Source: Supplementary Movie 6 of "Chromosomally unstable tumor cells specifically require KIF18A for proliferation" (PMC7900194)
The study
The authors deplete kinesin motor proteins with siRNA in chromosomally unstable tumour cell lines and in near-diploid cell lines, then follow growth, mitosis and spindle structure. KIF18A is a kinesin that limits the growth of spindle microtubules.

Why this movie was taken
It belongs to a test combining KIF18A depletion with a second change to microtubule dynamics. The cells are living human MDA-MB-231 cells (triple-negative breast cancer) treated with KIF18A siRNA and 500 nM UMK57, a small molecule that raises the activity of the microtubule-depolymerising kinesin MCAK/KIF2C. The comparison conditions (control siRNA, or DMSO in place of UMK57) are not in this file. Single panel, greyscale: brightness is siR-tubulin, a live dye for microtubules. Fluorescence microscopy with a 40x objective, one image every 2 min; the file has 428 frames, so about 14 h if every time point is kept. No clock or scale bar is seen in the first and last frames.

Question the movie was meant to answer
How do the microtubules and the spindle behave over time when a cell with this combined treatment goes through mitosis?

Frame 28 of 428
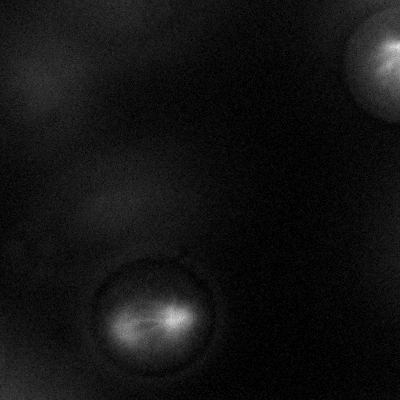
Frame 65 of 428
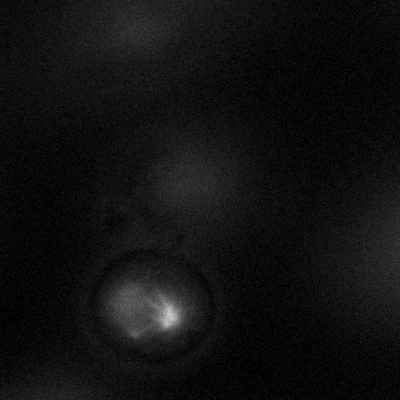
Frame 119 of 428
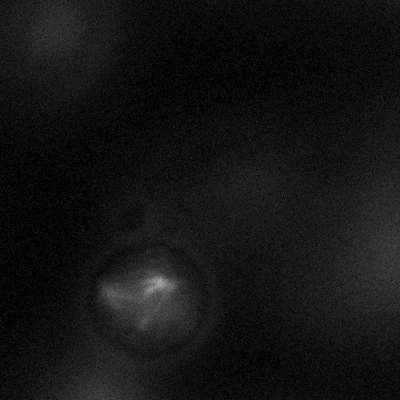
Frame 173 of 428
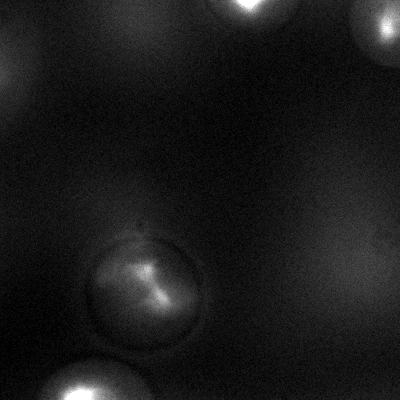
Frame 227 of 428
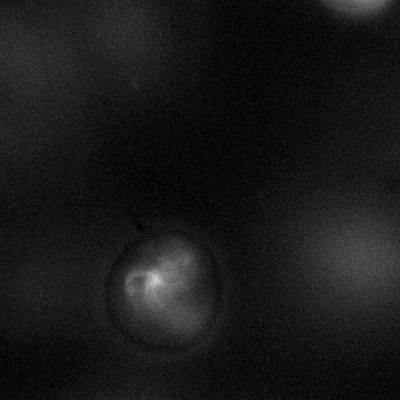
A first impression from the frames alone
Two organising sites repeatedly separate and draw back together instead of splitting once. Seen: the strong pole is compact around frames 62-65, forms a short bar at 74 and sits at the end of a long bundle at 86. It is compact again at 98, then near one end of a long bundle at 135-147. Two bright foci lie much closer at 171-173, and the axis is long again at 184-196. By eye, the spacing falls from roughly 70% of the cell diameter (frame 147) to about a quarter (173), then recovers to more than half in about 22 min. Pole splitting is known after KIF18A loss. Repeated reversal is a less familiar idea: clustering motors and outward forces may be nearly balanced, with raised MCAK shortening the link. Foci look brighter and rounder when close, which also fits end-on foreshortening, and pole identity across the sampled frames is not certain.

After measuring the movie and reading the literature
Split spindle poles look closer, then apart
In one rolling cancer cell lacking KIF18A and given UMK57, two bright ends of a broken-up spindle appear to come close once and move apart again, but flat images cannot show whether this is real movement or partly tilt, and the other claimed cycle is mostly a pole fading.

The needed test, true 3D spacing between marked centrosomes, cannot be run: the film shows one plane and microtubules only. Repeated return of split poles is therefore not shown. One of two claimed cycles holds, in one cell, as a change in projection; none of five other movies shows a clear cycle.

The first cycle does not stand. A second focus is present from frames 64-68, separates by 87-93, fades at 94-98 and brightens at 99-101. The compact pole at 98 is a bright pole beside a dim one. Measured spacing shortens to 0.22 of the cell diameter, but on a spot too weak to trust.

The second cycle is visible. End-to-end length falls from 0.75 of the diameter at frame 147 to 0.29 at 171-174 and recovers to 0.56 at 179. These ends were read by hand and mix tips with bright spots. Intensity peaks show a smaller change, 0.47 to 0.25 to 0.50, and stay flat until 157. The two foci approach without fusing.

The spindle is turning in the same period: one side pole fades and another comes into focus. Total signal stays flat while peak brightness rises, and sharpness drops at 177-180, exactly when length recovers. All this fits tilt. Against tilt alone, both foci remain high contrast when closest, which is hard to reconcile with a long link standing nearly upright. My focus measure, however, failed to separate known defocused poles. I favour rotation plus some real approach at 50%, pure rotation 30%, exchange of poles 15%.

Other movies do not settle it. The control stays bipolar. With KIF18A loss alone, one pair keeps 0.43-0.57 of the diameter in 15 chosen frames, but another shortens to 31 px before becoming unclear. One cell per condition gives no link to UMK57. Pericentrin spots also vary in spacing, but in a monopolar cell and in projection.

The paper's figure for this experiment counts cells that split poles (Fig. 8e), and Fig. 4g shows poles moving apart. I found no description of return in the passages read. The nearest opened paper reports fragmented poles that shrink and recover after a destabilising drug; pole coalescence is also known. What could be new is one possible return of a split pole pair. The proposed cause, balanced motors with MCAK shortening the link, is untested.

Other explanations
1. Pure rotation with constant spacing: about 30%. For: other poles enter and leave focus in the same frames, flat total signal, sharpness drop at 177-180. Against: both foci stay high contrast at closest approach. The rigid-body test that could decide was not possible.
2. Pole identity swap: about 15%. For: no centrosome marker; ends change from bright spots to tips at 177-179. Against: the same two linked foci can be followed frame to frame from 157 to 177.
3. Repeated true separation and re-clustering through nearly balanced motors with raised MCAK, as the first reader proposed: about 5%. Against: 1 of 2 cycles fails; 1 cell; 0 of 5 other movies; no test of motors.
4. Splice or bleaching as sole cause: under 5%. No duplicates, signal does not fall. Field-wide maxima reach 255 from about frame 151 when bright neighbours enter; peak signal inside the cell was lower.

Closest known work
Nearest: PMC8655040 (opened by passages). Same: fragmented spindle poles shrink, recover and fluctuate over time in living cells; centrosomes cluster into bipolar spindles in control cells. Differs: pole volume and intensity after cold and a destabilising drug, not spacing after KIF18A loss.
PMC7900194 (source, opened by passages): splitting after KIF18A loss, more with UMK57; HSET or CLASP1 co-depletion raises multipolarity in HeLa. No return of poles described.
PMC2719800 (opened by passages): pole coalescence in unstable cancer cells, inferred mainly from fixed cells.
PMC6422193 (opened by passages): clustering of extra centrosomes needs Aurora A.
PMC3226445 (opened by passages): fragmentation returns when Eg5 activity is restored.
PMC4198083, PMC5474744, PMC13159102: abstract openings only, not opened.
Left as new: at most one projected approach and re-separation of split poles in one KIF18A-depleted, UMK57-treated cell.

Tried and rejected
Automatic bright-object Feret length: broke the bundle into pieces, not used. Gaussian width and blob scale as a depth measure: the known defocused pole overlapped with the test foci, so they failed as a control. First Movie 2 tracking lost the cell, redone. Rigid-body test: not run, because the side poles cannot be localised at about 155-180. Measured frame 207: failed, both seeds on one object. Movies 3 and 4 were not measured.

